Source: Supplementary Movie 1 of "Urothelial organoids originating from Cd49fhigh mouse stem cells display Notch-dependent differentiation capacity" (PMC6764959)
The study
The authors grow organoids in Matrigel from cells of the mouse bladder lining (urothelium), and test what controls their growth and differentiation and whether they work as an epithelial barrier.

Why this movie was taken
It is an example of the barrier assay, based on fluorescence recovery after photobleaching (FRAP). Left panel, NMU-o-P: organoid kept in complete (proliferation) medium. Right panel, NMU-o-D: organoid moved after 7 days to differentiation medium, without EGF, LY2157299, Noggin, WNT3A and RSPO1. Green is FITC-dextran (about 3-5 kDa), a diffusible tracer added to the culture medium during both culture stages; no other marker is described. The laser (488 nm, maximum power) was pointed into the lumen, the organoid's central cavity, for 20 s to bleach the tracer there. Labels give the phase (such as Pre-Bleaching, Recovery) and hours. Confocal, 40x objective; recovery images every 30 min for up to about 14 h; the last frame reads 13.5 hours. No scale bar is visible in the frames seen.

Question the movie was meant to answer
How does the tracer signal inside and outside each organoid compare before bleaching, after it and during recovery, in the two culture conditions?

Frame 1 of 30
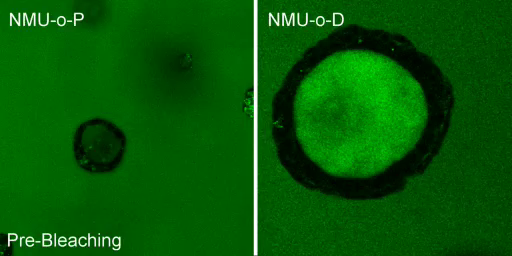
Each organoid is a closed shell of urothelial cells around a lumen, a miniature bladder with its apical side normally facing the cavity. In bladder, basal and intermediate cells lie beneath superficial umbrella cells, whose tight junctions and uroplakin-rich apical membranes restrict leakage between and through cells. FITC-dextran is small enough to diffuse through Matrigel but should not readily cross cell membranes, so the walls appear as dark rings, with a few bright specks that may be endocytosed tracer or debris. Bleaching the lumen will destroy fluorescence there without opening the wall; any recovery would then report unbleached dextran entering from outside, mainly between cells or by vesicular transport.

Before bleaching, both lumens already contain tracer, so it entered or was enclosed during culture. The proliferation-medium organoid is small and thin-walled, with luminal signal about half that of the surrounding gel. The differentiation-medium organoid has a thicker wall, and its large lumen is about 1.75 times as bright as its surroundings. A freely leaky wall should let that difference dissipate, so this epithelium probably retains dextran, perhaps trapped earlier and concentrated by water loss, although luminal autofluorescence or dextran binding could contribute. Steady-state brightness alone cannot measure permeability; recovery will test it.

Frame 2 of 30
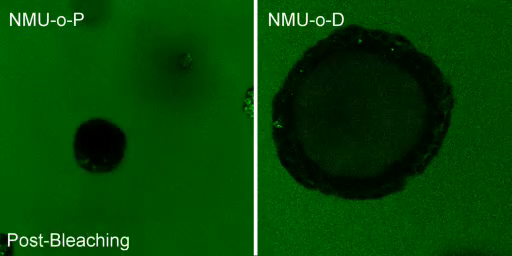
The laser has destroyed the fluorescence of the luminal tracer in both organoids while leaving the epithelial shells in place, with unchanged outlines. Most wall specks persist in the differentiation-medium organoid, whereas several specks in and beside the proliferation-medium lumen go dark and only a dimmer cluster remains in its wall, so the beam probably bleached tracer in or on those cells too. The dextran itself should still be there with its FITC bleached, so each wall now separates a largely dark pool from a fluorescent reservoir outside. The proliferation-medium lumen is as dark as its wall. The differentiation-medium lumen falls to just over a third of its gel but stays faintly brighter than its wall, probably through incomplete bleaching of a larger, brighter pool. Its whole cross-section dimmed, consistent with free tracer mixing through one cavity during the 20 s pulse.

The surrounding gel keeps most of its signal right up to both walls, and neither lumen has visibly refilled, so neither wall is wide open on this short timescale. Slower leakage remains untested, and at equal permeability the larger lumen, with less wall per volume, would refill more slowly.

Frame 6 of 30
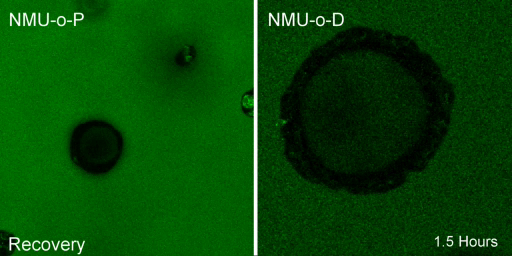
Both epithelia are still keeping most of the outside dextran out of their lumens 1.5 h after bleaching. The proliferation-medium lumen, almost as dark as its wall at 0 h, rises to a little over a fifth of the gel signal by 0.5 h, then stalls or dims slightly. A steady leak between cells should keep filling such a small cavity, so this step argues against a freely open wall. Limited dextran entry is possible, but the organoid and its neighbours shift and its wall specks fade in the same interval, so a new optical section, or mixing with unbleached tracer elsewhere in the lumen, could also explain it.

The differentiation-medium lumen stays weakly fluorescent with no clear rise. Its contrast with the gel shrinks mainly because the gel signal drops by about a quarter and becomes noisier, so this is not refilling. The organoid's cross-section narrows by about 4%, through slight contraction or a changed section. Its thick wall remains continuous, consistent with junctions and apical membranes still restricting dextran. Neither lumen has recovered its pre-bleach level, and the two permeabilities cannot yet be ranked.

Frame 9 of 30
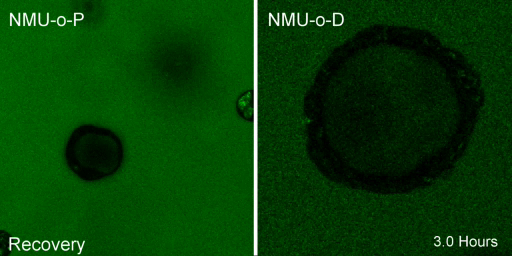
Both epithelia still keep the outside dextran largely out at 3 h. The proliferation-medium lumen stays only faintly above its wall and at about a fifth of the gel, with no steady rise since 1.5 h. Extra time without filling strengthens the case against an open paracellular leak in this small cavity, and suggests that the earlier faint signal was a one-off step rather than the start of continuous entry. Its profile becomes slightly wider and less round. Fluid uptake or cell rearrangement could do this, but a neighbouring body blurs out over the same interval, so a shifted optical section may be enough.

The differentiation-medium lumen also remains dim and fairly even, inside a continuous thick wall. The organoid now widens by about 3%, regaining its width just after bleaching, through luminal fluid or a changed section. The bright material in a notch on its outer surface stays there, with no trail of tracer crossing into the lumen, so it is probably debris or trapped dextran rather than a breach. Both walls therefore look restrictive so far, but slow leakage and any difference between them remain unresolved.

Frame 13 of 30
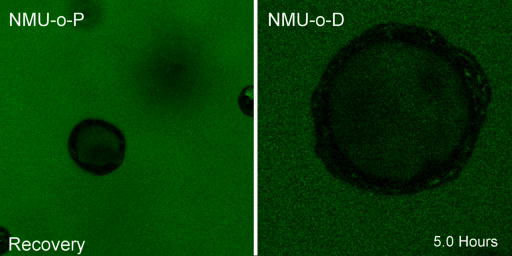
The proliferation-medium organoid is now probably letting dextran in: its lumen nearly doubles relative to the gel, from about a fifth at 3 h to almost two-fifths at 5 h, while its wall stays dark. Much of the gain comes by 4 h. Slow entry through or between cells fits better than the one-off step I suggested earlier. The lumen is uneven, however, with a persistent dim patch toward one side. Free dextran should mix across so small a cavity within minutes, so the patch is probably out-of-focus wall or cells, and a shifting section could contribute to the rise.

The differentiation-medium lumen shows no refilling over the same interval. In its bulging outer wall, bright spots and short lines become more distinct, perhaps dextran in clefts between outer cells or in vesicles. The inner wall stays dark, consistent with a seal nearer the lumen, where umbrella-cell junctions would lie. A dim luminal patch emerging by 4 h may be a shed cell or out-of-focus wall. The tracer in the outer notch disappears without luminal filling, further weakening the breach explanation.

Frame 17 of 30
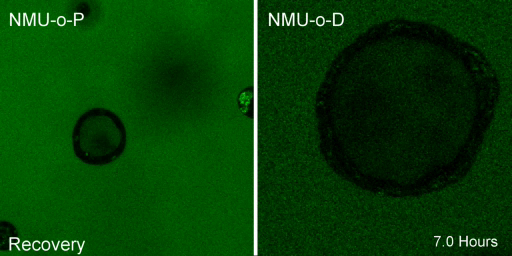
The proliferation-medium lumen regains its pre-bleach relation to the gel by 7 h, reaching about half the gel signal, as it had before the laser pulse, and it is more evenly filled than at 5 h. The gain was spread over several hours while the wall stayed dark, which favours slow dextran entry over the one-off step I first proposed. The lumen still sits below the gel, as it did originally, so this wall slows the tracer without excluding it. Its cross-section becomes rounder and a little smaller while a neighbouring body sharpens, so a shifting section may still contribute; the dim patch persists, consistent with out-of-focus cells. Small bright spots become distinct within the wall, and some persist between time points. They are probably dextran in endocytic vesicles or clefts between cells, but none is seen crossing into the lumen.

The differentiation-medium lumen shows no comparable gain. It widens by about 6% and dims slightly, perhaps through fluid uptake or a changed section, and the bright lines in its bulging wall fade without luminal filling. Any tracer reaching that outer wall therefore still seems blocked deeper in. The conditions are diverging, but the lumens' different volumes still prevent a direct ranking of permeability.

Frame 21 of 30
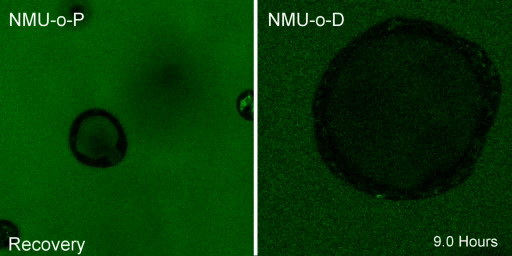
The proliferation-medium epithelium changes locally while its lumen holds steady at about half the gel signal. By 8 h a paler patch replaces dark wall on one side, where a small bright spot lay earlier, and by 9 h it is a rounded area reaching the lumen. Its signal matches the dim part of the lumen rather than the gel, and a dark outer rim seems to remain. One wall cell may have lost membrane integrity and admitted dextran, perhaps while dying; a pocket of lumen pushing between cells, or a tilted section through the wall, would look similar. If it were an open breach, dextran should flood so small a cavity within minutes. Instead the lumen stays near its pre-bleach relation to the gel, as if slow entry were now balanced. The organoid also widens slightly, by swelling, growth or a changed section.

The differentiation-medium lumen dims instead of refilling, losing about a sixth of its signal while the gel loses only about a twentieth. Its radius grows by roughly 6% inside a continuous wall, and fluid entering a sealed cavity would dilute the remaining tracer by about this much. A new bright speck at the outer surface adds nothing to the lumen.

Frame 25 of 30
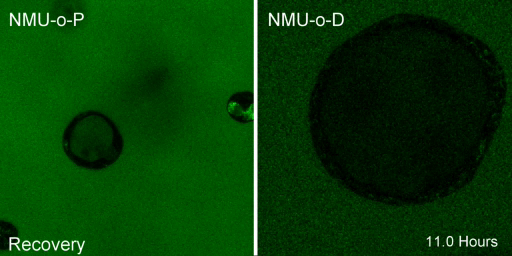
The proliferation-medium lumen keeps about half the gel signal at 11 h, after a small dip near 10 h that then reverses, so slow dextran entry still looks balanced rather than growing. The pale area in its wall persists; from about 10.5 h it is less sharply outlined, while small pale lobes appear at the nearby lumen edge. This weakens my dying-cell idea: a luminal pocket between rearranging cells, or a section grazing uneven wall, fits better. A spot in the opposite wall becomes clearer, perhaps dextran in a vesicle, without luminal filling. The neighbour entering view holds patchy material brighter than the gel inside a dark rim, probably concentrated tracer or autofluorescent cell debris.

The differentiation-medium organoid enlarges gradually, by roughly 4% across, with a continuous wall. Its lumen widens by about 7% and dims by about a sixth, while the gel barely changes. If the section is unchanged, lumen volume has grown by nearly a quarter, which would dilute a trapped pool by close to the observed amount. Fluid secretion, with cells stretching around it, could drive this. Dilution could also mask slight entry, but nothing here shows refilling.

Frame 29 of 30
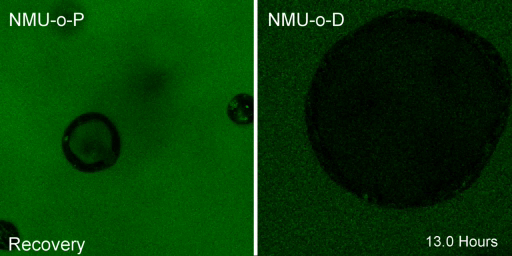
The differentiation-medium organoid keeps expanding behind an intact wall: it grows by 4-5% across between 11 and 13 h, pushing outward on several sides, and its lumen widens by about 8% as the wall thins. Because this continues the earlier growth, lumen inflation by ion-driven fluid secretion, with cells stretching to cover it, becomes more likely, though a section moving toward the equator is not excluded. A sealed epithelium would help hold such fluid; in pancreatic organoids, opening the junctions lets 3-5 kDa dextran in and then makes the lumen shrink [PMC12807866]. The lumen dims by a further fifth, about what dilution would give, and is now only slightly brighter than the wall. The gel signal is also weak, so slight entry could be missed.

The proliferation-medium lumen stays at about half the gel signal. The pale pocket in its wall remains at the same site, blurring at 12.5 h and sharpening again at 13 h, when it nearly reaches the outer edge without flooding the lumen. That again fits rearranging cells or a grazing section better than a breach. The small dark-rimmed neighbour loses most of its bright patches after 12 h, probably as its contents move or leave the section, although tracer loss is possible.

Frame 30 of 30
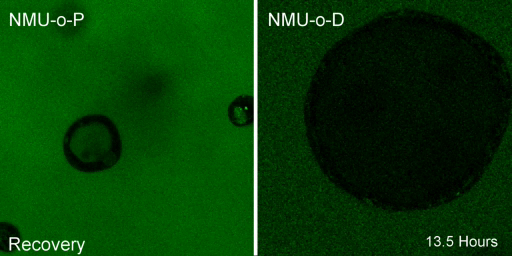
The two epithelia end the recovery in opposite states. At 13.5 h the proliferation-medium lumen has fully regained, and slightly passed, its original relation to the gel: about 60% of the gel signal, against about half before bleaching. Slow dextran entry is the likeliest cause, without proof of its route, and the final small rise may owe something to a changed section. The pale pocket in its wall is now a rounder, better-defined body with a dark outer rim, dimmer than most of the lumen. That fits a rounded cell, a vacuole or a partly sectioned pocket better than an open breach. The spot in the opposite wall almost vanishes, probably a vesicle or cleft leaving the section. Some of the neighbour's bright material reappears, so its earlier dimming was probably movement, not tracer loss.

The differentiation-medium lumen, once brighter than its gel, is now at about a third of it and barely above its wall. The organoid is still expanding, by about 1% in this half hour, as fast as before. A sealed, inflating cavity would behave this way, so the result supports a tight barrier, but larger volume, dilution and weak gel signal prevent a firm ranking from one organoid per condition.

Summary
Each organoid is a urothelial shell that separates luminal fluid from dextran in the gel. Tight junctions and specialised apical membranes probably form the seal, though the movie labels neither. Before bleaching, the proliferation-medium lumen had about half its gel's signal and the differentiation-medium lumen about 1.75 times its gel's. The laser darkened both lumens without visibly opening the walls.

The proliferation-medium lumen stayed near a fifth of the gel signal until 3 h, rose through 5 h, regained its original half by 7 h, then held roughly there and ended at about 60%. Slow dextran entry is the likeliest cause, although shifts of the optical section could contribute.

The differentiation-medium lumen never refilled. After narrowing by about 4% in the first 1.5 h, its organoid widened by nearly a fifth (about 13% beyond its starting width), its lumen widened by about 40% and its wall thinned by over a third. Fluid-driven inflation probably did this. By 13.5 h its lumen was almost as dark as its wall.

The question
Before bleaching (frame 1), the proliferation-medium lumen was dimmer than its gel and the differentiation-medium lumen brighter. Bleaching darkened both lumens (frame 2), while gel outside each wall kept most of its signal. During recovery, the proliferation-medium lumen regained its earlier lumen-to-gel relation by 7 h and kept or slightly passed it (frames 9, 13, 17, 25, 30), without matching the gel. The differentiation-medium lumen fell from just over half its gel's signal at 1.5 h, a ratio raised mainly by a dimming gel, to a third at 13.5 h (frames 6, 17, 25, 30), with no recovery.

The movie answers the visible comparison clearly for these two organoids, but permeability only partly. It supports a tighter barrier after differentiation, yet lumen size, dilution by expansion, weakening gel signal, focus shifts and one organoid per condition prevent a firm ranking.

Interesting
1. The differentiation-medium lumen starts brighter than its gel. Cells may trap dextran before sealing and then remove water, or transport it inward; pH-dependent FITC brightness, binding or autofluorescence could mimic this. The excess is clear, its cause uncertain. Test: add a pH-insensitive dextran before or after differentiation, with tracer-free controls.

2. The differentiation-medium organoid enlarges while its wall thins and its lumen darkens. If it is roughly spherical, lumen volume nearly triples from 1.5 h while wall volume hardly changes, so stretching of existing cells around secreted fluid could explain it. Dilution would account for most of the darkening; repeated imaging of a pool that is not replenished could add to it. I am confident of enlargement in this section, less so of inflation. Test: z-stacks with a membrane dye, with and without ion-transport inhibitors.

3. The proliferation-medium wall develops a pale pocket by 8-9 h, which persists to the end with varying sharpness and never visibly floods the lumen. It could be a luminal pocket, a vacuole or a damaged cell; confidence is low. Test: three-dimensional imaging with membrane, ZO-1 and cell-death markers.

